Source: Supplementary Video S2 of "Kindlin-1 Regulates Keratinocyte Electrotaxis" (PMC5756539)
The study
The authors apply direct-current electric fields of physiological strength (up to 200 mV/mm) to cultured human keratinocytes and track their migration. They compare normal cells with cells from a patient with Kindler syndrome, a blistering skin disease caused by mutations in FERMT1, the gene for the focal adhesion protein kindlin-1.

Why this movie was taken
It compares four immortalized keratinocyte lines, all at 200 mV/mm. Top left, NHK (normal human keratinocytes); bottom left, KS (patient cells); top right, KS_WT (KS cells expressing wild-type kindlin-1–mCherry); bottom right, KS_MT (KS cells expressing kindlin-1–mCherry with the W612A mutation, which blocks binding to β1 integrin). Left panels look like transmitted light; right panels are fluorescence, presumably mCherry (channel not stated). Coloured dots and lines mark individually tracked cells and their paths; colours only tell cells apart. The field is horizontal, cathode to the left. The printed clock runs from 0 to 60 min. No scale bar is visible in the frames seen.

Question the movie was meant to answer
How do the cells in each of the four lines move in the field, in what direction and how far?

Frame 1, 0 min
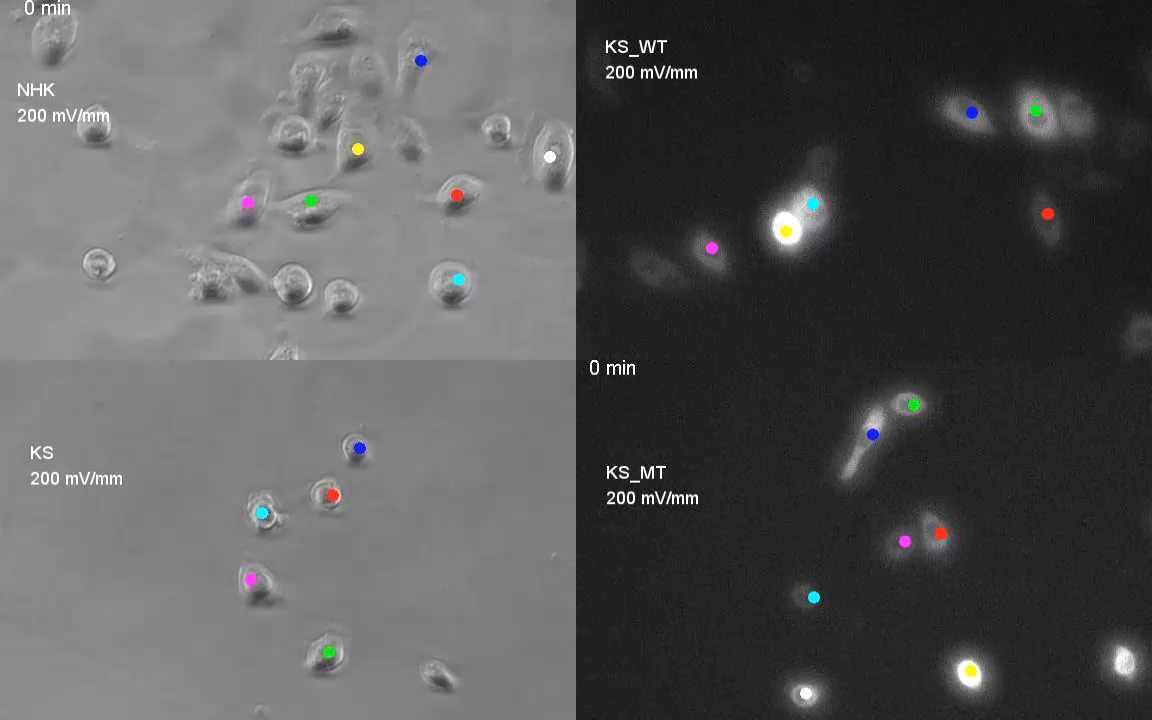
Keratinocytes crawl by pushing out an actin-rich lamellipodium, anchoring it through integrins, pulling on those anchors and releasing the rear. Kindlin-1 binds the tail of β1 integrin and, with talin, helps switch the receptor on, so it links the matrix outside to traction inside. Wounded skin generates its own electric field, and in other work normal keratinocytes follow such a field toward the cathode, the wound-centre direction. The experiment asks whether that steering needs kindlin-1, and specifically its grip on β1 integrin: KS cells lack functional protein, KS_WT restores it, and KS_MT restores a form that cannot bind.

At time zero no paths exist yet, and no line shows a shared front facing the cathode. NHK cells are a mixture, some spread or elongated along various axes and others still round. The few KS cells in view are mostly compact and rounded, which would fit weak adhesion, although round NHK cells are present too. In both rescue lines the signal, presumably kindlin-1–mCherry, varies greatly between cells, so dose differs from cell to cell. It looks diffuse through the cell bodies; adhesions cannot be resolved here. One KS_MT cell already extends a long process, so the mutant line can elongate.

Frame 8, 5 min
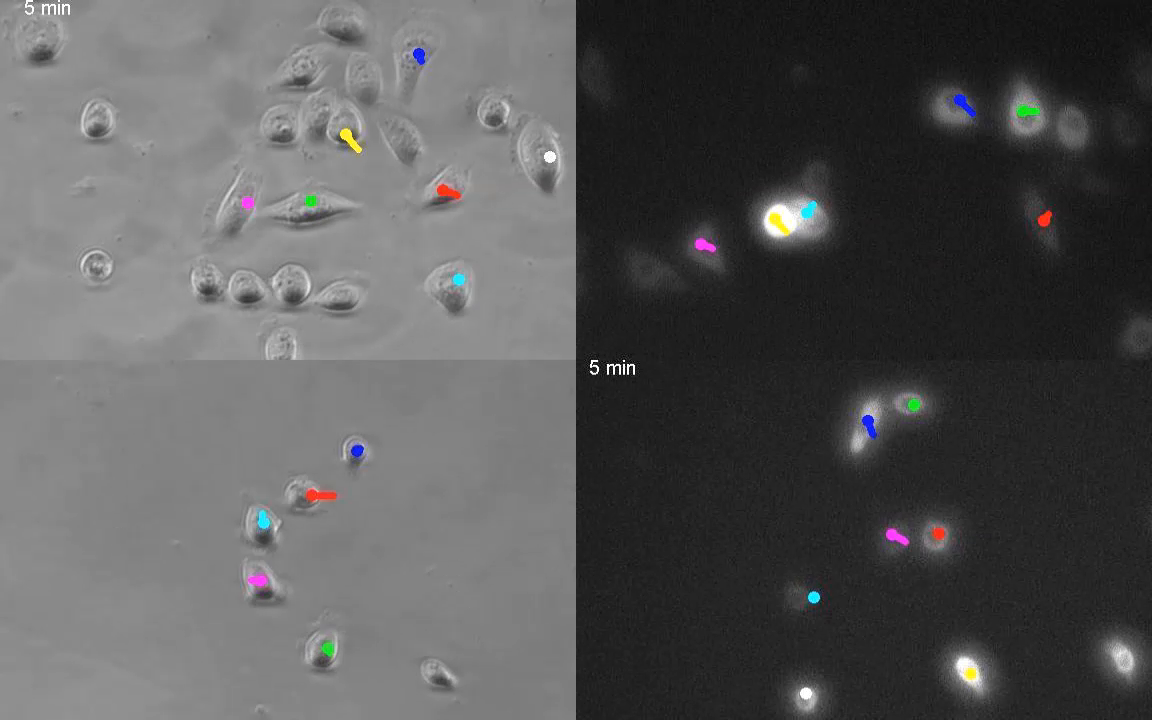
The cells have begun to remodel and take their first short steps, and the restored line looks the most consistent so far. All six tracked KS_WT cells shift at least slightly toward the cathode, while untracked neighbours move differently, which argues against simple stage drift. In NHK, two cells step cathodally while most tracked positions barely change; one round cell has become triangular and others have lengthened, so they are spreading before translocating.

KS cells are mixed: one makes the largest cathodal step of its group, another shifts slightly toward the anode, and the rest hardly move. Losing functional kindlin-1 therefore does not abolish crawling or spreading. In KS_MT, one cell moves cathodally and the elongated cell pulls in its long process, so part of its displacement is probably retraction. Weak β1-integrin anchorage could favour that, but ordinary rear release would look the same. A single 5-min step cannot separate steering from random motility.

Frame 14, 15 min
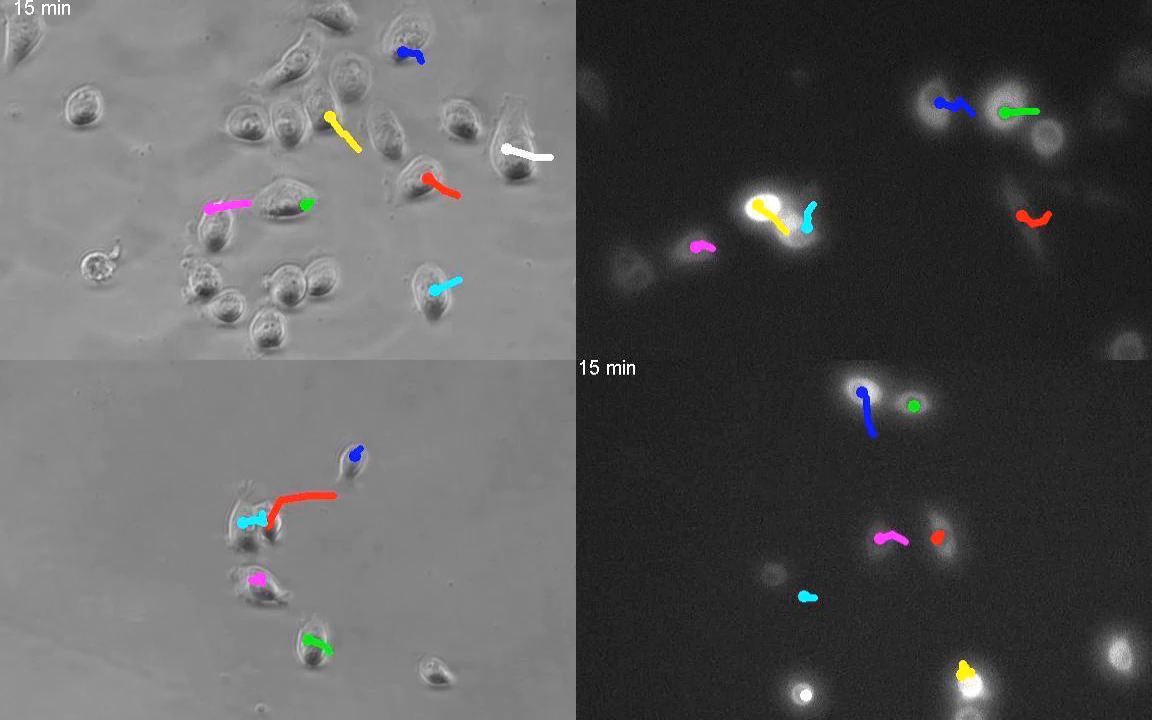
The normal line has now joined the restored line in cathodal migration, with front and rear beginning to sort along the field. Six of seven tracked NHK cells gain clear cathodal displacement. The spindle-shaped seventh pulls in its anodal end while its cathodal end holds, then advances slightly: rear release before net translocation, which its point track understates. One round, probably weakly attached NHK cell stays put as neighbours move, arguing against drift. In other work, fields redistribute EGF receptors across keratinocytes, and directed epithelial movement needs PI3K (PMC6036678); the lag here may be time to polarize or spread.

KS_WT cells keep going cathodally, although one moves mostly across the field. KS cells remain uneven: one runs fastest of all until 10 min, then slows and turns as it meets a neighbour; two others drift cathodally. So cathodal movement can occur without functional kindlin-1.

KS_MT progress is weakest on average. The elongated cell has rounded up, moving mainly across the field, supporting retraction, and several others barely move. One dim cell, however, leaves its start obliquely and gains about as much cathodal ground as the fastest KS_WT cell, with its point lagging behind it.

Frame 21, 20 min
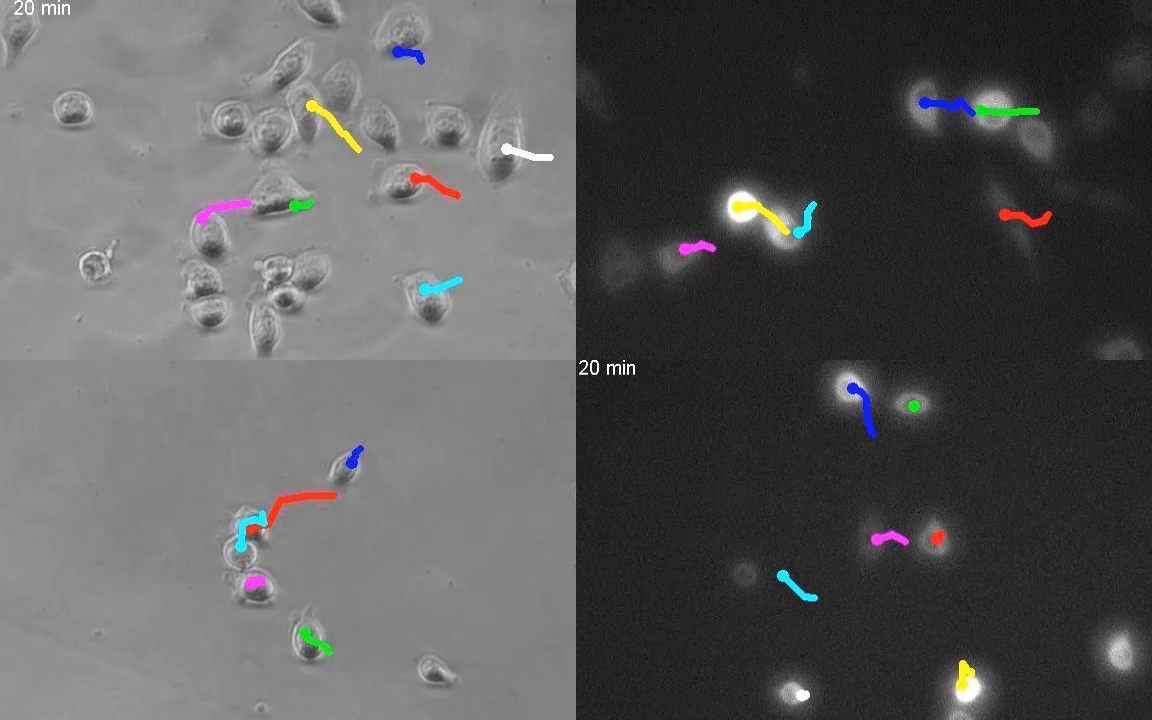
Cathodal steering is now most uniform in KS_WT: all six tracked cells gain ground, including the one that had been crossing the field. One holds a crescent shape, convex toward the cathode, as expected of a broad leading edge ahead of a retracting rear. NHK cells, including several untracked ones, also keep advancing, but less evenly: one pauses and another veers across the field. In one NHK cluster, a large cell that had stayed round since the start is replaced by two smaller round bodies of similar size pressed together, probably a division.

Among KS cells, the early runner resumes its cathodal path after contact. Its neighbour rounds up and shifts mostly across the field, so contact probably redirects motion here; the other tracked KS cells barely move.

KS_MT remains patchy, not immobile. The retracted cell turns partly cathodal, and an elongated cell rounds up without its track advancing. The dim cell makes the longest cathodal step of its line, longer than any KS_WT step in this interval, although its point still trails it. Loss of β1 binding may weaken sustained traction, but these cells can still move cathodally.

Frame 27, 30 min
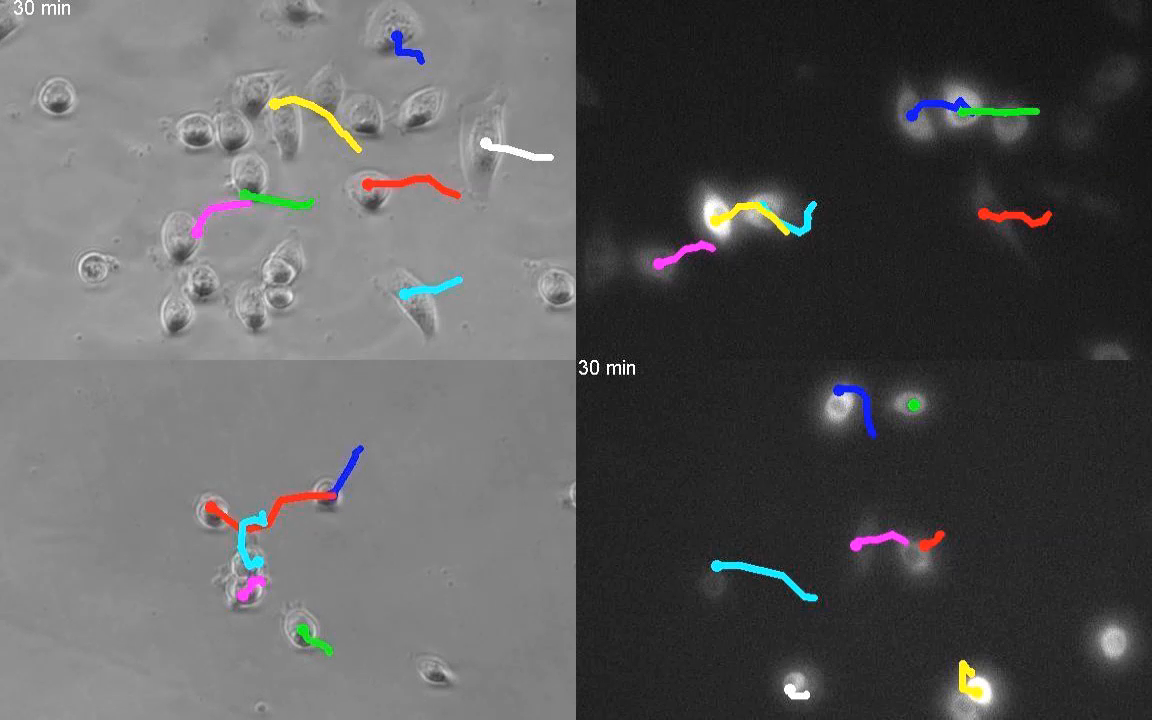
NHK and KS_WT cells now sustain cathodal migration, as expected if the field keeps biasing protrusion to one side. All six tracked KS_WT cells advance, including the one that first moved across the field. Most NHK cells advance too, untracked neighbours included. The former spindle cell compacts and moves off; its large track step partly reflects the point catching up after tail release. Another NHK cell spreads into a flat sheet lying across the field, with a broad ruffled edge on its cathodal flank, and moves sideways toward the cathode: the protruding front, not the long axis, sets its direction of travel. The round NHK cell still stays put.

In KS, the fast runner breaks from its neighbour and heads cathodally, while that neighbour backs slightly anodally. Contact repulsion could contribute. A third cell travels mostly across the field, and others hardly move.

Several KS_MT cells creep cathodally, one goes anodally and one is stationary. The dim runner keeps going, and its cathodal gain rivals that of the fastest KS_WT cells. β1 binding therefore seems to support consistency rather than being strictly required.

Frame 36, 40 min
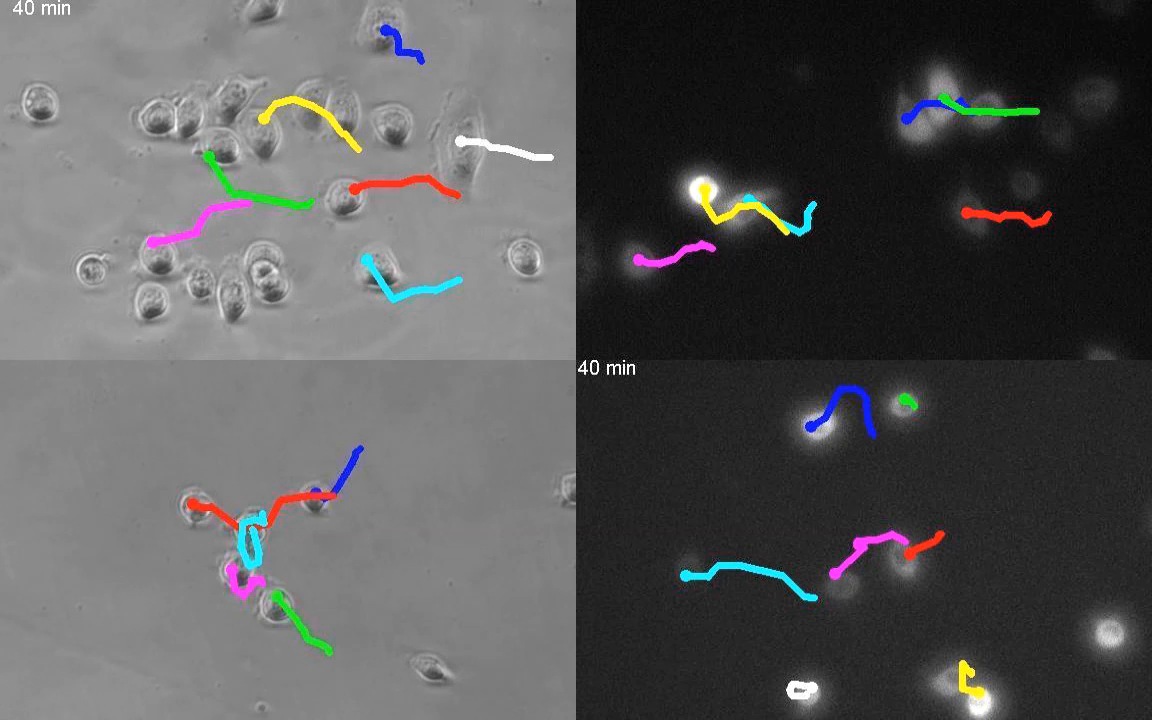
The cathodal bias persists in NHK and KS_WT, but KS_WT cells slow after 35 min. All six still gain cathodal ground over the interval, and two of them now crowd with an untracked neighbour, so contact may limit them. The brightest one contracts into a ball while moving mostly across the field; partial detachment or early mitotic rounding could explain it, and its saturated signal cannot report a change in kindlin-1. In NHK, an obliquely elongated cell draws in its anodal tail by 35 min, then moves off: rear release before translocation again. The cell lying across the field keeps its broad cathodal ruffle and advances. Two untracked round NHK cells also travel cathodally, so rounding alone does not mean immobility.

KS cells are gaining: the fast runner continues, and a formerly sluggish cell advances obliquely. The cell near the contact site reverses back across the field, so persistent direction remains uneven.

KS_MT narrows the gap, with five of seven tracked cells moving cathodally, some further than KS_WT cells; one steps anodally and one stays put. The lines now differ less in pace than in how many cells respond, so β1 binding may affect when or how reliably cells respond.

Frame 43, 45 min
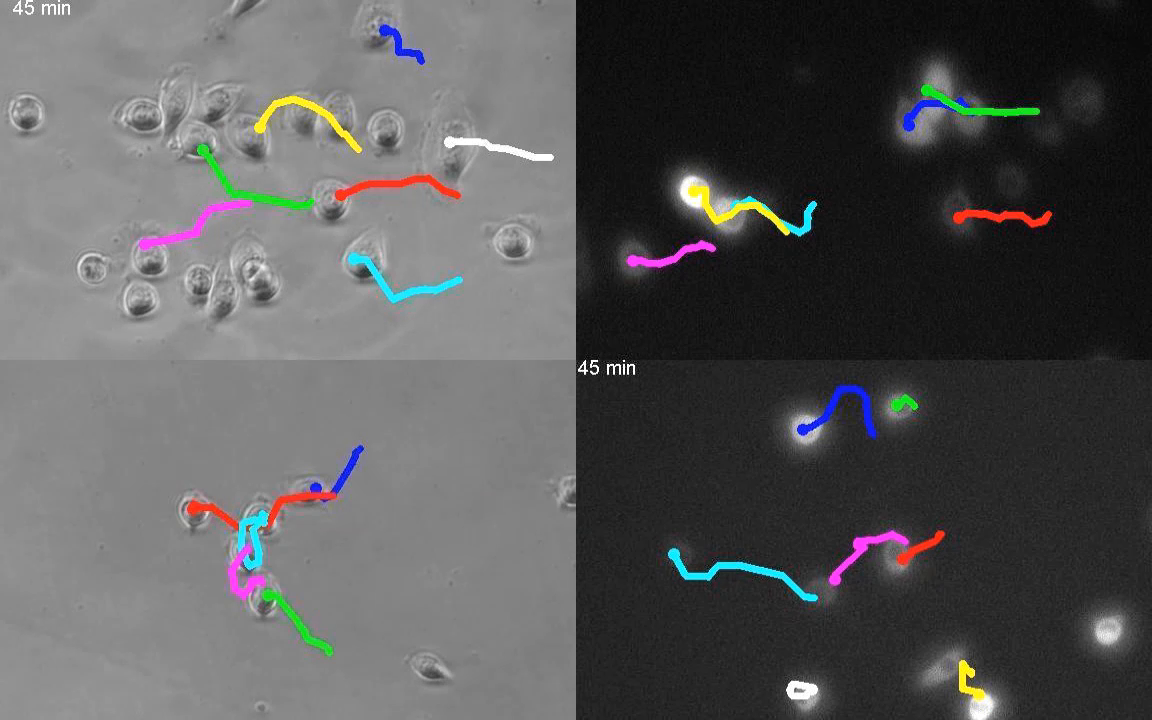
Losing β1 binding does not slow the responding cells in this interval: KS_MT cells, on average, gain as much cathodal ground in these 5 min as NHK and KS_WT cells, each about 1% of a panel width, while KS cells as a group gain nothing. NHK has fallen from nearly twice that rate. Six of seven NHK cells still gain cathodal ground, two only slightly and one of those mainly moving across the field. Several untracked round cells advance while the fixed round cell stays put.

In KS_WT, the brightest cell remains a ball yet moves cathodally, and its neighbour compacts behind it. Rounding has therefore not abolished its movement, leaving partial detachment or mitotic rounding unresolved. In the crowded group, one tracked cell stalls.

The KS fast runner stalls with no visible cell in contact, so contact alone cannot explain its pauses. Another KS cell lengthens along the field without translocating, and one near the contact site moves across and anodally.

In KS_MT, three tracked cells creep cathodally, while the runner veers mostly across the field. A dim cell advances further than its nearly static point suggests. Direction sensing can persist here despite intermittent traction, probably.

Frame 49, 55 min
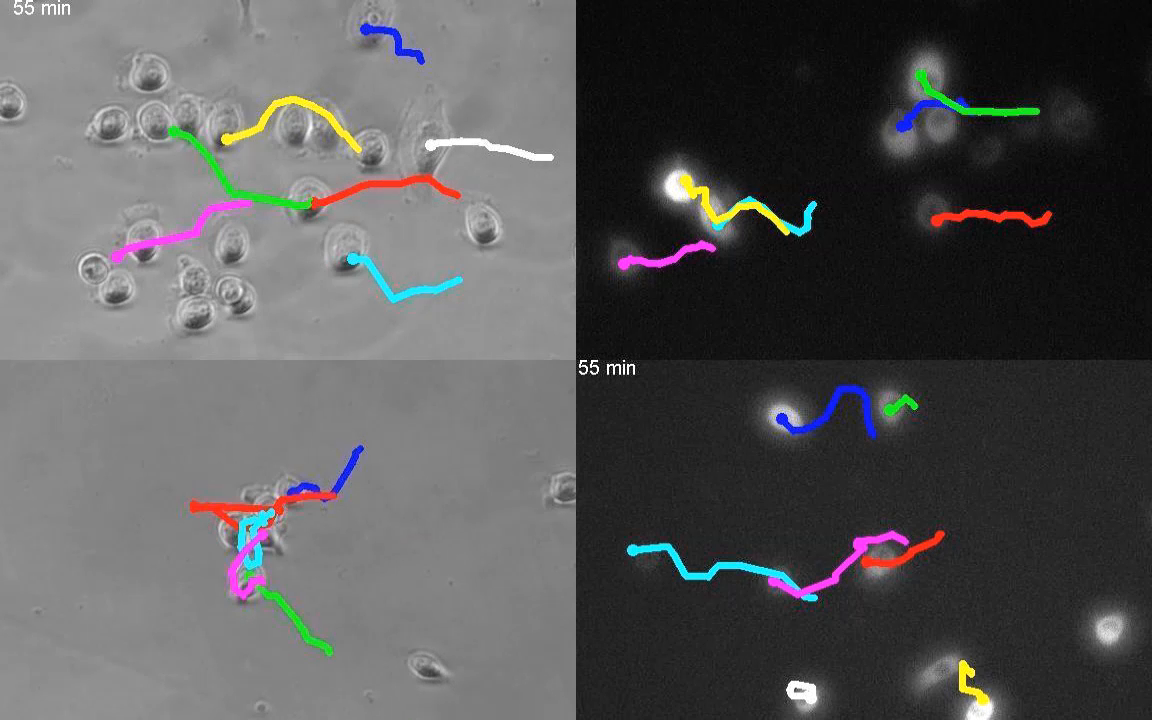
The W612A cells now divide sharply into movers and non-movers, so losing β1 binding does not prevent directed migration. Five of seven tracked KS_MT cells gain cathodal ground, and both dim cells advance further than any tracked KS_WT cell, although one point's step is lengthened by catching up with its cell. Two tracked cells stay nearly fixed, perhaps because they are poorly polarized.

NHK remains steady: six of seven tracks advance, and the seventh cell moves slightly although its point does not. An untracked round cell lengthens along the field, then compacts further cathodally, again suggesting extension before rear release.

KS_WT gains are mostly small. Its crowded cells begin to separate, one moving mainly across the field. The brightest cell dims and lengthens by 50 min, then rounds up again, making mitotic rounding less likely.

The KS fast runner turns back: its body lengthens and shifts anodally by 50 min. At 55 min its point jumps onto a neighbour that already carries another point, while a round cell at the cathodal edge of the cluster carries none. That unmarked cell is probably the runner, so its true reversal is shorter than the track. Two other KS cells advance cathodally and two drift anodally, so KS cells keep moving but hold direction poorly.

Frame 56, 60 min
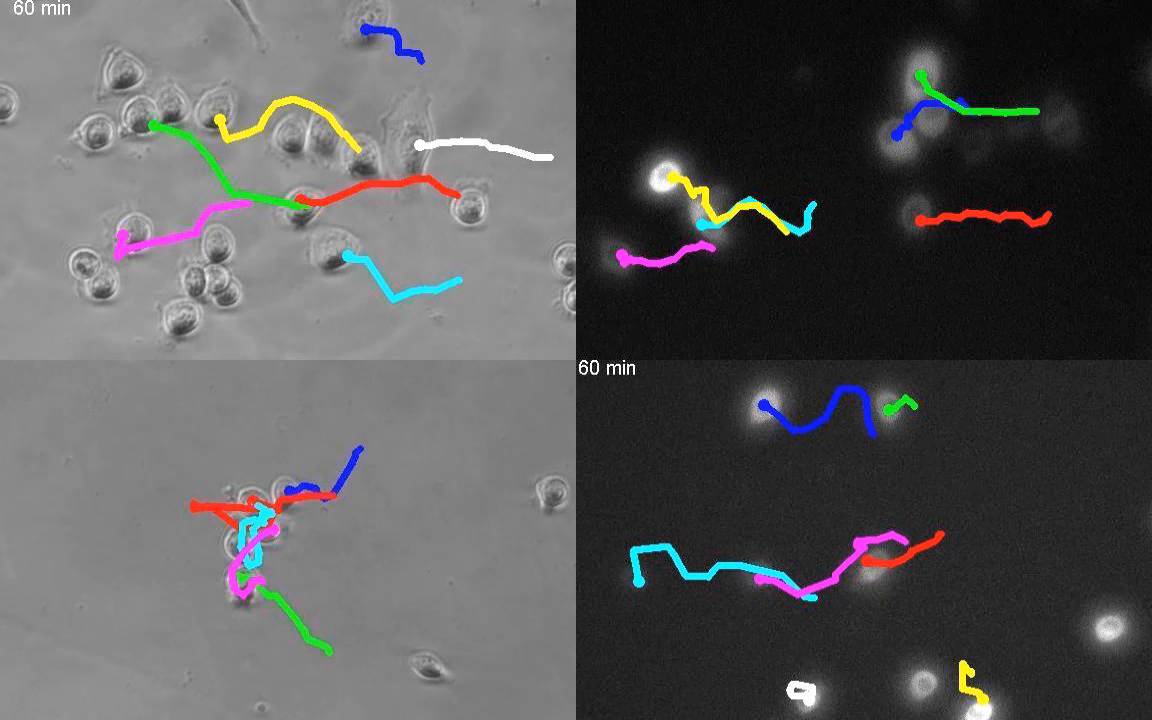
The hour ends with cathodal steering nearly universal in NHK and KS_WT and uneven in the two lines lacking kindlin-1's β1 grip. Five of seven NHK points still advance, though one cell travels mostly across the field and another point stays fixed. The seventh jumps anodally while its cell creeps cathodally, probably a tracking correction. Two NHK cells enter from the anodal side.

In KS_WT, three cells gain cathodal ground, two move mainly across the field and one holds still. The brightest cell keeps advancing while rounded.

In KS, the point of the fast runner still sits on a neighbour; the unmarked round cell that is probably the runner shifts slightly across the field. In KS_MT, the dim runner moves obliquely, both across the field and cathodally, two other cells advance, and the rest barely move. An untracked elongated cell withdraws its anodal end and rounds up near its cathodal end.

Over the hour every tracked NHK and KS_WT cell ends cathodal of its start, with nearly all steps cathodal. KS cells crawl paths about as long as NHK cells relative to the panel, yet only about seven steps in ten are cathodal; KS_MT lies between, with two cells making no headway. β1 binding therefore probably matters for keeping direction more than for moving at all, although samples are small and no field-free control is shown.

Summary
Keratinocytes crawl by extending a front, gripping the matrix through integrins, pulling and releasing the rear. A field steers them by biasing where the front forms. Kindlin-1 helps activate β1 integrin, so it links matrix grip to traction. At 0 min no line showed a shared front. By 5 min all tracked KS_WT cells had shifted cathodally, while many NHK cells were still remodelling. By 15 min most NHK cells had joined them, and both lines kept a cathodal bias to 60 min, with somewhat shorter KS_WT steps after 35 min. One NHK cell spread across the field and moved behind a broad cathodal ruffle (from 25 min); another withdrew its tail before advancing (30–40 min). KS cells moved but lacked consistent direction: one ran early, paused near a neighbour at 15 min, ran again and turned back by 50 min. KS_MT cells split into movers and near-stationary cells. KS cells crawled about as far along their paths as NHK cells, relative to the panel, but only about 70% of their steps were cathodal against nearly all in NHK. Kindlin-1's β1 grip therefore probably helps cells hold the field's direction, rather than being needed for crawling itself; whether it acts in sensing the field or in stabilizing the front cannot be told. In other work KS cells still express kindlin-2, which partly compensates (PMC3679067), and might explain residual movement. Integrin activity and forces were not imaged.

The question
The movie answers partly. By 60 min all seven tracked NHK and all six KS_WT cells lie cathodal of their starts, by about 22% of a panel width on average in NHK and 18% in KS_WT. Among five KS cells, three end cathodal (one position uncertain because its point probably moved to a neighbour), one near its start and one anodal; the mean gain is about 8%. Among seven KS_MT cells, five end cathodal, averaging 13% over all seven, but gains range from slight to the longest in the movie; two make none. Frames 1, 29 and 54 show this best. Few cells, tracking errors, no scale bar and possibly unequal magnification limit conclusions. This movie has no field-free control, but in a companion movie of the study NHK and KS cells without a field scatter in mixed directions, while NHK cells in a field all end cathodal.

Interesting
First, the brightest KS_MT cells barely move, whereas dim ones travel far; the brightest KS_WT cell moves well. High mutant dose might interfere with adhesion, or immobile cells may simply be thicker and brighter. Confidence is low, as the brightest signals are saturated. Sort cells by mCherry level, add a volume dye and compare speeds.

Second, several compact, round NHK cells travel cathodally, some with a small ruffle on their cathodal side, while one round neighbour hardly moves. Migration may need little spreading, provided some adhesion and polarity remain. I am confident of the movement, not the mechanism. Image F-actin and adhesions by TIRF, and vary matrix density or block β1 integrin.

Third, tracked KS cells converge into a cluster by 60 min, and direction changes often occur near neighbours. Contacts may override steering when matrix grip is weak, but chance collisions could explain this, and the fast runner also stalled without visible contact. Confidence is low. Compare sparse and dense cultures, with and without field, and block cadherins.

